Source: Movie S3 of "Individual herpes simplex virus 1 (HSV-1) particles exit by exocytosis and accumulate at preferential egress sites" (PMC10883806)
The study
The authors follow herpes simplex virus 1 (HSV-1) leaving infected cells, using live fluorescence microscopy of recombinant viruses with fluorescent tags, and compare several cell types and virus strains.

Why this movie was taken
It follows infected cells over hours, to complement short recordings of single particles. Vero cells (African green monkey kidney epithelium) were infected at high multiplicity with HSV-1 IH02, which carries a red capsid tag (mRFP-VP26) and a green pH-sensitive envelope tag (gM-pHluorin). The frames show one fluorescent colour, magenta, taken to be the capsid tag, over a greyscale transmitted-light image; no separate green signal is visible. Cells were chosen at 4 h post-infection for mRFP-VP26 in the nucleus. Single panel, laser scanning confocal, one frame every 60 s. The caption says 4 to 8 h post-infection, but 155 frames at 60 s cover only about 2.6 h, so exact times are unsure. No clock is printed. Images were drift-corrected, which probably explains the shifting black borders. Scale bar 10 µm according to the matching figure.

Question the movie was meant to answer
Where is the capsid signal in and around infected cells, and does its distribution change over time, and if so how?

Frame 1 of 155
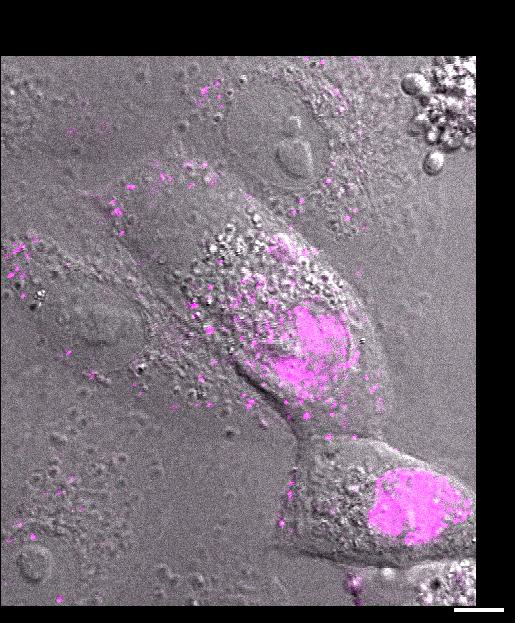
HSV-1 turns these Vero cells into capsid factories. In other work, VP26 enters the nucleus with the major capsid protein and decorates capsids assembled there; DNA-filled capsids bud through the nuclear envelope into the cytoplasm, acquire their final envelope from trans-Golgi or endosomal membranes, and leave by exocytosis. The movie asks how mRFP-VP26 is shared among nucleus, cytoplasm and cell surface as infection proceeds.

Two neighbouring cells are already in the late phase, with nuclei packed with VP26. The signal is too dense to separate assembled capsids from free protein, and its gaps are probably nucleoli or marginalised chromatin. These two cells seem to be at different stages. The elongated cell also has many cytoplasmic puncta, densest among the vesicles beside its nucleus, as expected if capsids are already exiting. The lower cell keeps nearly all its VP26 in the nucleus, with a few puncta along its edges and its border with the elongated cell.

The surrounding cells lack nuclear VP26, and one still shows clear nucleoli, yet they carry scattered puncta. These are probably inoculum particles, attached or endocytosed, so puncta at cell edges cannot yet be called newly released virus. Only change over time can show that.

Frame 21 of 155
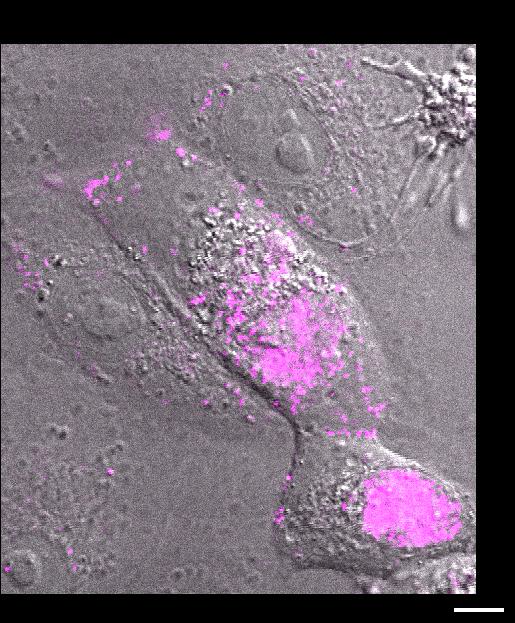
The elongated cell now gathers capsid signal at particular parts of its edge. At its far end, the two corners push outward by several micrometres, and scattered VP26 puncta give way to larger, brighter clusters there, most clearly in the last few minutes. Puncta also line its border with the lower cell more densely, and those in the vesicle-rich cytoplasm beside the nucleus become brighter and coarser. This fits capsids moving to envelopment membranes, then probably along microtubules to favoured exit sites. The advancing edge could instead be sweeping up inoculum particles, and without the gM signal I cannot tell whether any have been released.

Puncta do not build up in the neighbours lacking nuclear VP26, so a general focus change is unlikely. The lower cell still holds its VP26 almost entirely in the nucleus, supporting an earlier stage.

The rounded, blebbing cell beside them sends out long thin processes, possibly as it dies, with little VP26 visible.

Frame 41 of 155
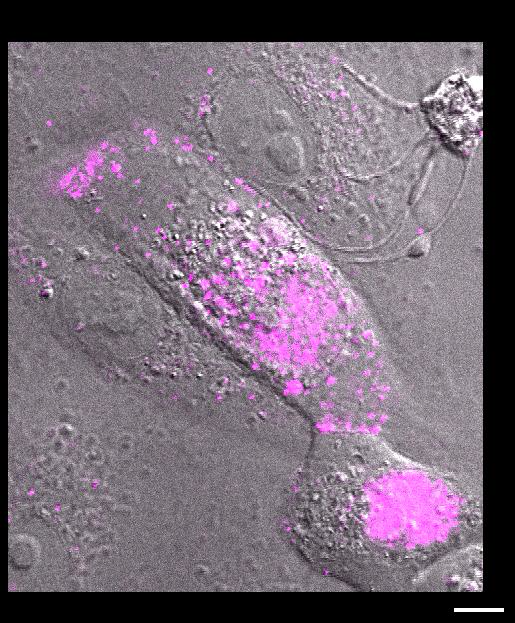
The elongated cell keeps loading capsids onto two parts of its surface, so the pattern looks sustained. At its far end, one corner builds a broad, dense VP26 patch, while the other holds only separate puncta as the edge between them bulges forward. At the opposite pole, puncta become more numerous between the nucleus and the border with the lower cell, and bright clusters recur along that border, shifting in place and size. The lower cell has few cytoplasmic puncta, so these capsids probably come from the elongated cell. This border barely moves, so sweeping up inoculum explains its clusters poorly, though it remains possible at the advancing end. Directed transport to adhesive or contact sites is my guess; release or transfer is not shown.

The elongated cell's nucleus stays rich in VP26, so export has not visibly emptied it. The lower cell's VP26 still stays almost wholly nuclear 20 minutes on, so its nuclear exit is delayed or slow.

The blebbing cell contracts into a compact body, its processes still attached across its neighbour.

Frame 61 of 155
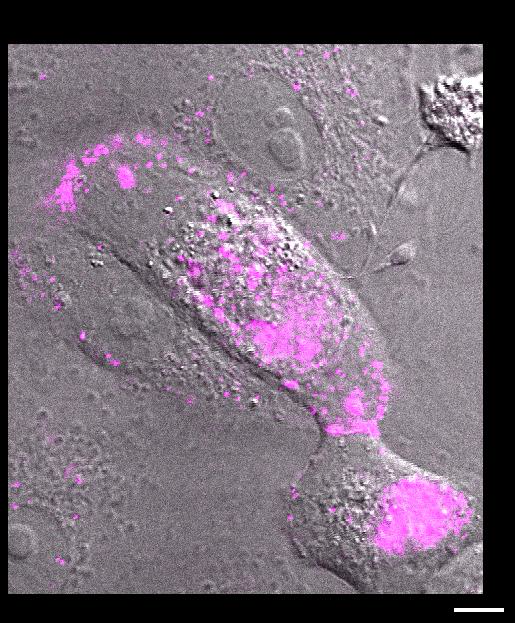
The elongated cell is concentrating VP26 right at its margins. Along the border with the lower cell, separate puncta join into a nearly continuous band within about four minutes; its middle soon thins again, leaving two end patches, before the band re-forms. Signal also spreads up the adjoining free edge, with large clusters appearing just inside, one of them at the end. At the far end, the patch thins, thickens and then narrows into a rim, and puncta now string along the edge between the two corners. This edge has hardly advanced, which weakens the idea that it sweeps up inoculum. Capsids are probably delivered and then held at these sites, inside the cell or stuck outside after release; in other work, Vero cells release HSV-1 at specific pocket-like areas of substrate- and cell-adherent surfaces [PMC7503644].

The lower cell gains a few VP26 puncta among the vesicles beside its still-full nucleus, about twice the earlier density though still very few. This may be its first nuclear export; transfer across the border is not shown.

In the elongated cell's nucleus, VP26 becomes patchier, densest on one side; redistribution, overlying cytoplasmic clusters or a focus shift could explain this, so it is not proof of emptying.

The blebbing cell loses most of its processes across its neighbour.

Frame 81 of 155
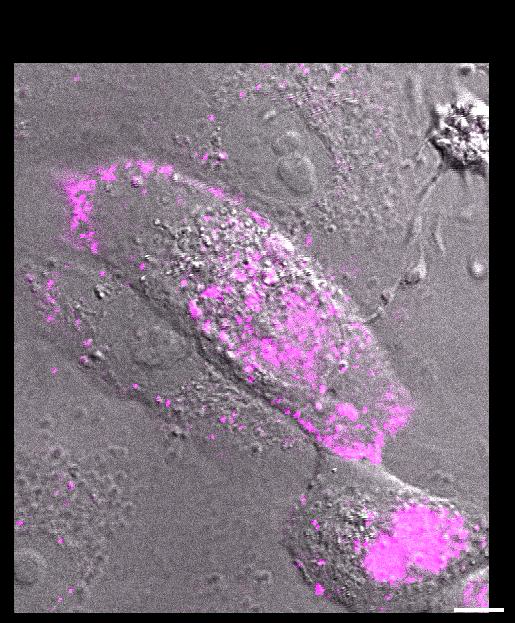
The elongated cell keeps supplying both poles with capsids, and its surface stores persist. At the border with the lower cell, the VP26 band remains throughout and spreads along both adjoining edges, especially into a corner that pushes outward by about 4 µm. Large clusters just inside the border come and go within minutes, probably capsid-loaded vesicles gathering and dispersing, or crossing the focal plane. At the far end, the rim holds and puncta extend along both sides.

This cell's nuclear VP26 looks dense when the flat neighbours blur briefly about four minutes in, and grainy when they are sharp, most of all at the end. Its texture therefore depends at least partly on the height of the optical section, and is poor evidence for or against depletion by export.

The lower cell is slowly populating its cytoplasm. Its puncta beside the nucleus reach two to three times their early density, and a bright cluster appears at its margin away from the border about five minutes in and persists. Its nucleus stays full, so this is probably the start of its own export, though captured or transferred virus is possible. Signal in a third cell at the field edge could reflect movement into view or new VP26 expression.

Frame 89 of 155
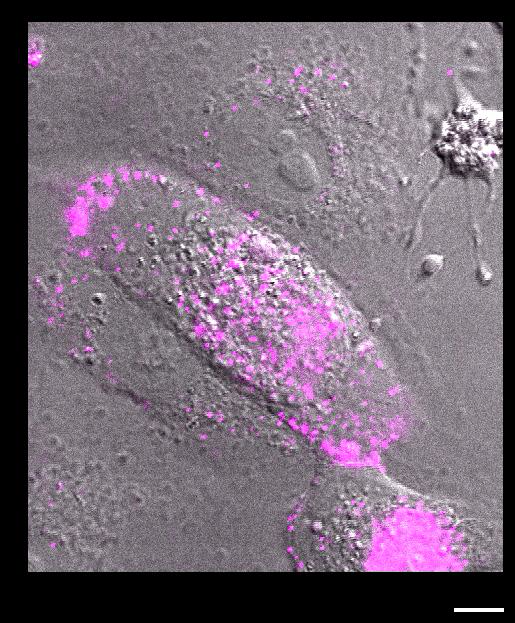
The elongated cell keeps its capsid stores at both poles, and a brief focus change shows how they sit in depth. About a minute into the interval, the spread-out neighbours blur for a single frame, so the focus has probably moved up. The far-end rim almost vanishes while the band at the border with the lower cell stays bright. The rim therefore probably lies low, in the thin adherent edge, whereas the border band extends through more of the cell's height.

In the same plane, the elongated cell's nucleus looks densely packed with VP26 and turns grainy again when focus returns. The graininess mostly reflects a section low in the nucleus or beneath it, not a nucleus emptied by export.

Large clusters just inside the border still come and go, consistent with continuing delivery. The lower cell now carries a row of puncta along its free edge and a few more among its vesicles, more than three times their early density. They do not increase in the one raised-focus frame, so the upward step does not create them; slow export of its own is the likeliest source, though captured virus is not excluded. Its nucleus still looks full in the part seen, as the field shifts and its lower side, with the earlier margin cluster, slides out of view.

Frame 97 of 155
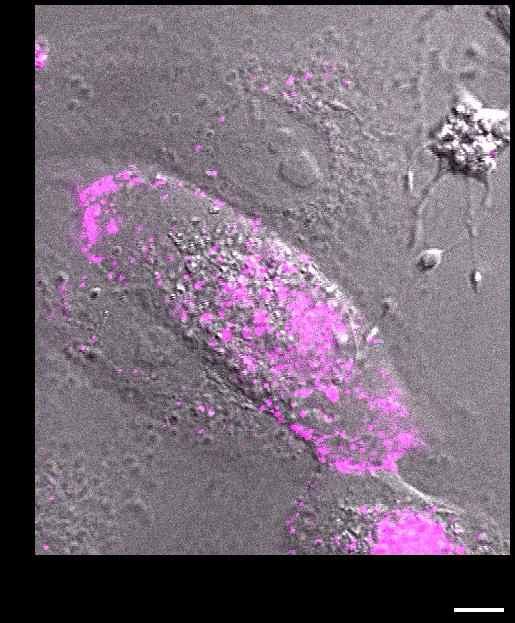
The elongated cell seems to hold two capsid pools: a persistent one at its margin and a mobile one just inside. The VP26 band at the border with the lower cell and the adjoining edges never breaks up, yet the large cluster behind it is gone within about three minutes. Another cluster on the side edge appears and disappears in a similar time, and a late one at the outward-pushing free edge has largely broken up a minute later. The clusters are probably capsid-carrying vesicles arriving or dispersing, though movement through the focal plane remains possible. The lasting band fits virus docked beneath the membrane or stuck outside after release; in other work, released HSV-1 stays bound to the cell surface for long periods [PMC8704881]. VP26 alone cannot tell these apart.

At the far end, the compact patch and neighbouring puncta rearrange into a nearly continuous rim around the corner, again favouring retention along the edge.

The lower cell keeps its edge puncta and its cytoplasmic puncta, now nearly four times their early density, but far sparser than the elongated cell's. Only the upper part of this cell remains in view, and its nucleus there is still packed. Export therefore seems under way but slow, and transfer across the border is not evident.

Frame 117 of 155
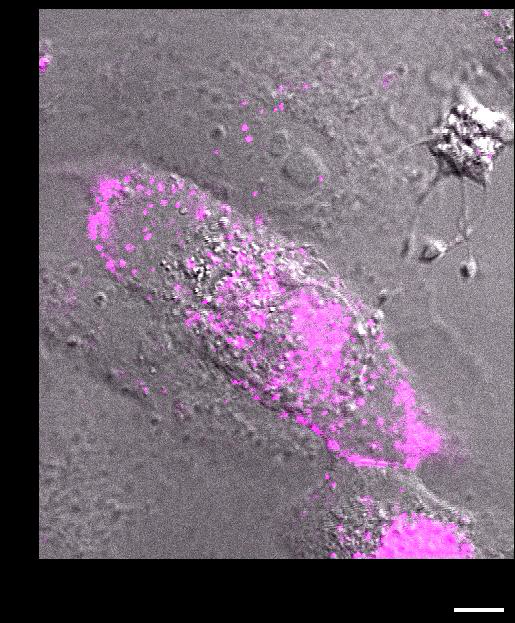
The elongated cell increasingly loads capsids onto the free corner beside its border with the lower cell, and this corner extends as it fills. Over about 20 minutes, the front of its VP26 signal moves outward by about 5 µm, and scattered VP26 there merges into a broad, dense patch that runs up the side edge, while the cytoplasm behind the border loses most of its larger clusters. This fits cytoplasmic capsids moving out to the margin and being held there. A fuzzy fringe beyond the main patch, briefly a separate clump, could be capsids in a thin protrusion or virus stuck outside; VP26 alone cannot decide.

The border band lasts but narrows into a thin line, perhaps because fewer capsids wait behind it. The far-end store also persists, with more separate puncta inside it. Focus has probably drifted up, since the flat neighbours soften and the elongated cell's nucleus looks denser, so part of this thinning may be optical.

The lower cell steps up its export. Within a few minutes its cytoplasmic puncta, scattered among the vesicles beside and above its nucleus, reach about five times their early density and then stay there. The visible part of its nucleus remains packed, so the supply is not exhausted. Its edge puncta dwindle, perhaps with the focus change.

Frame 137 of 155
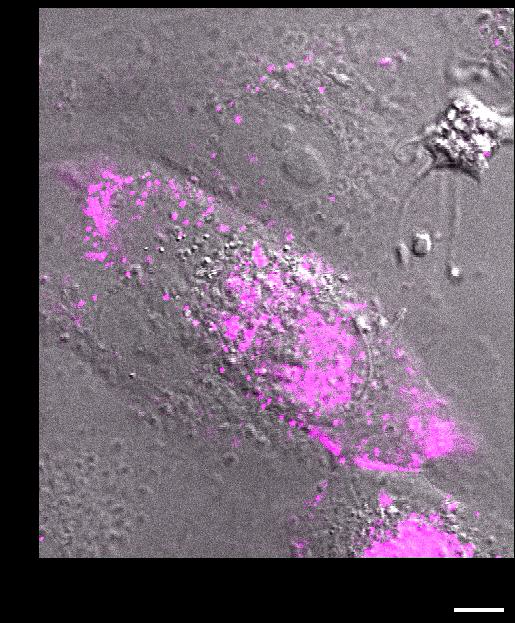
The elongated cell keeps redistributing capsids along its margin without giving up its surface stores. At the free corner, the long side-edge patch breaks up while a compact VP26 mass forms at the tip, which pushes about 4 µm further outward into the former fuzzy fringe. This suggests that at least some of that fringe was a thin protrusion now being loaded, though released virus could be stuck there too. The border band thickens within about 10 minutes and continues along the edge facing the flat neighbour, so its earlier thinning was not lasting depletion. It ends as two bars with a gap at the junction, so even retained capsids shift.

At the far end, the rim loosens into a patch and separate puncta. Nuclear VP26 turns grainy and then dense again, giving no sign of steady emptying.

The lower cell keeps its cytoplasmic puncta at about the level already reached, and late on it gathers some into a larger cluster above its still-packed nucleus. Its export thus appears to continue without building a margin store in the part still in view. The flat neighbours still lack nuclear VP26, so spread to them is not evident.

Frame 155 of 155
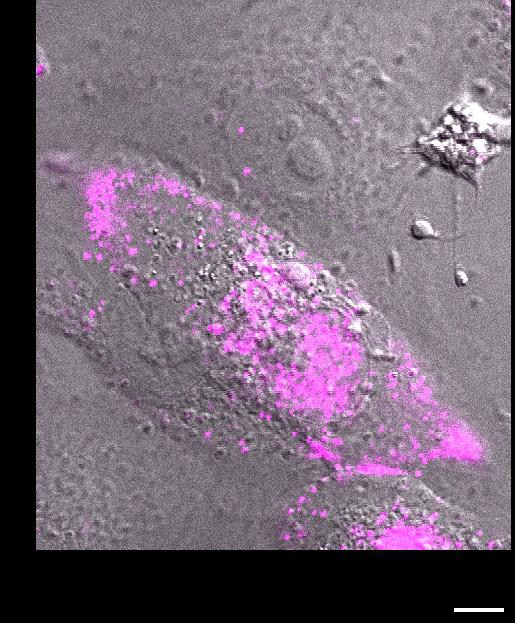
The elongated cell ends the movie with its capsid stores in place, while the lower cell's cytoplasmic VP26 rises again. After a brief dip, puncta multiply over about the last seven minutes among the lower cell's vesicles beside the nucleus and along its free edge, reaching or slightly passing its earlier peak. The rise precedes the final blurring of the flat neighbours, so a focus shift alone is unlikely to explain it, and puncta beside a packed nucleus fit continuing export of its own better than transfer across the border.

In the elongated cell, the free corner keeps its VP26 mass, which spreads briefly up the side edge and then gathers at the tip again, about 3 µm further out. The border retains its two bars, and the far-end patch becomes compact again.

Overall, capsid signal moves from a largely nuclear and scattered pattern to lasting accumulations at selected margins, without visible nuclear emptying, although the brightest nuclear signal saturates the display and could hide a modest loss. This suggests directed delivery and retention there, probably while production continues. VP26 alone does not show release, and the flat neighbours still lack nuclear signal.

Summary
HSV-1 assembles capsids in the nucleus. In other work, they bud into the cytoplasm, are enveloped on trans-Golgi or endosomal membranes, and leave by exocytosis. Times here count from the movie's start, probably about 4 h post-infection. At 0 min, two cells have nuclei rich in mRFP-VP26, but only the elongated one has many cytoplasmic puncta. By 20–40 min, its capsid signal gathers at its far end and at the border with the lower cell. By 60 min, border puncta form a nearly continuous band, after one interruption. Around 80–96 min, large clusters behind the band come and go within minutes while the band persists. The free corner beside the border pushes outward from about 66 min, fastest around 96–112 min, and is heavily loaded by 116 min. These stores reshape but last to 154 min. The elongated cell's nucleus stays rich in VP26, with its texture following focus, so production probably continues. The lower cell's cytoplasmic puncta, about one in view at first, increase gradually from about 45 min, reach four to five times their early density by about 100 min and then hold, with a last rise at the end. This is probably its own slower export.

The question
Partly answered. Capsid signal occupies the nucleus, the vesicle-rich cytoplasm and the cell margins, and its distribution does change. In the elongated cell, scattered puncta (frame 1) give way to patches at the far end and border (frame 41), then a border band and far-end rim (frame 89), then a loaded free corner (frames 117 and 155). Nuclear VP26 does not visibly empty, but the display saturates and could hide a modest loss. The movie does not show whether marginal capsids are enveloped, inside or released, because no gM signal is visible and the membrane is not resolved; in other work, released HSV-1 stays bound to the cell surface for long periods [PMC8704881]. Puncta on flat neighbours may be inoculum. Focus changes blur comparisons, and only the upper part of the lower cell stays in view after about 95 min. Essentially one cell shows the full sequence here; a companion HSV-1 movie from 11 h onward also shows VP26 building up at margins and junctions.

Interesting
1. The free corner extends by about 12 µm as VP26 accumulates there (frames 97–155). Exocytosis might add membrane, or adhesive, protruding edges might attract virus carriers. In other work, Vero cells release HSV-1 at substrate- and cell-adherent surfaces [PMC7503644], and Rab6a carriers gather at the cell periphery even without productive infection [PMC11406995], so these may be the cell's own secretory sites. The association is clear, the cause a guess. Imaging an adhesion marker and gM-pHluorin, with exocytosis or microtubules disrupted, would test this.

2. Capsids load the border mainly from the elongated cell's side. The lower cell's own puncta begin to rise as the border band forms, but stay sparse and build no comparable band. It could be a later-stage infection exporting its own capsids, or receive some virus across the border. I am fairly sure of the asymmetry, unsure of the puncta's source. Infecting neighbours with differently tagged viruses would reveal transfer; electron microscopy would place the particles.

3. Large clusters turn over within minutes behind a lasting band. They could be groups of carriers or vesicles holding several virions; focal-plane movement could mimic turnover, so confidence is moderate. Fast volumetric imaging with photoactivated capsids would show whether they feed the band.

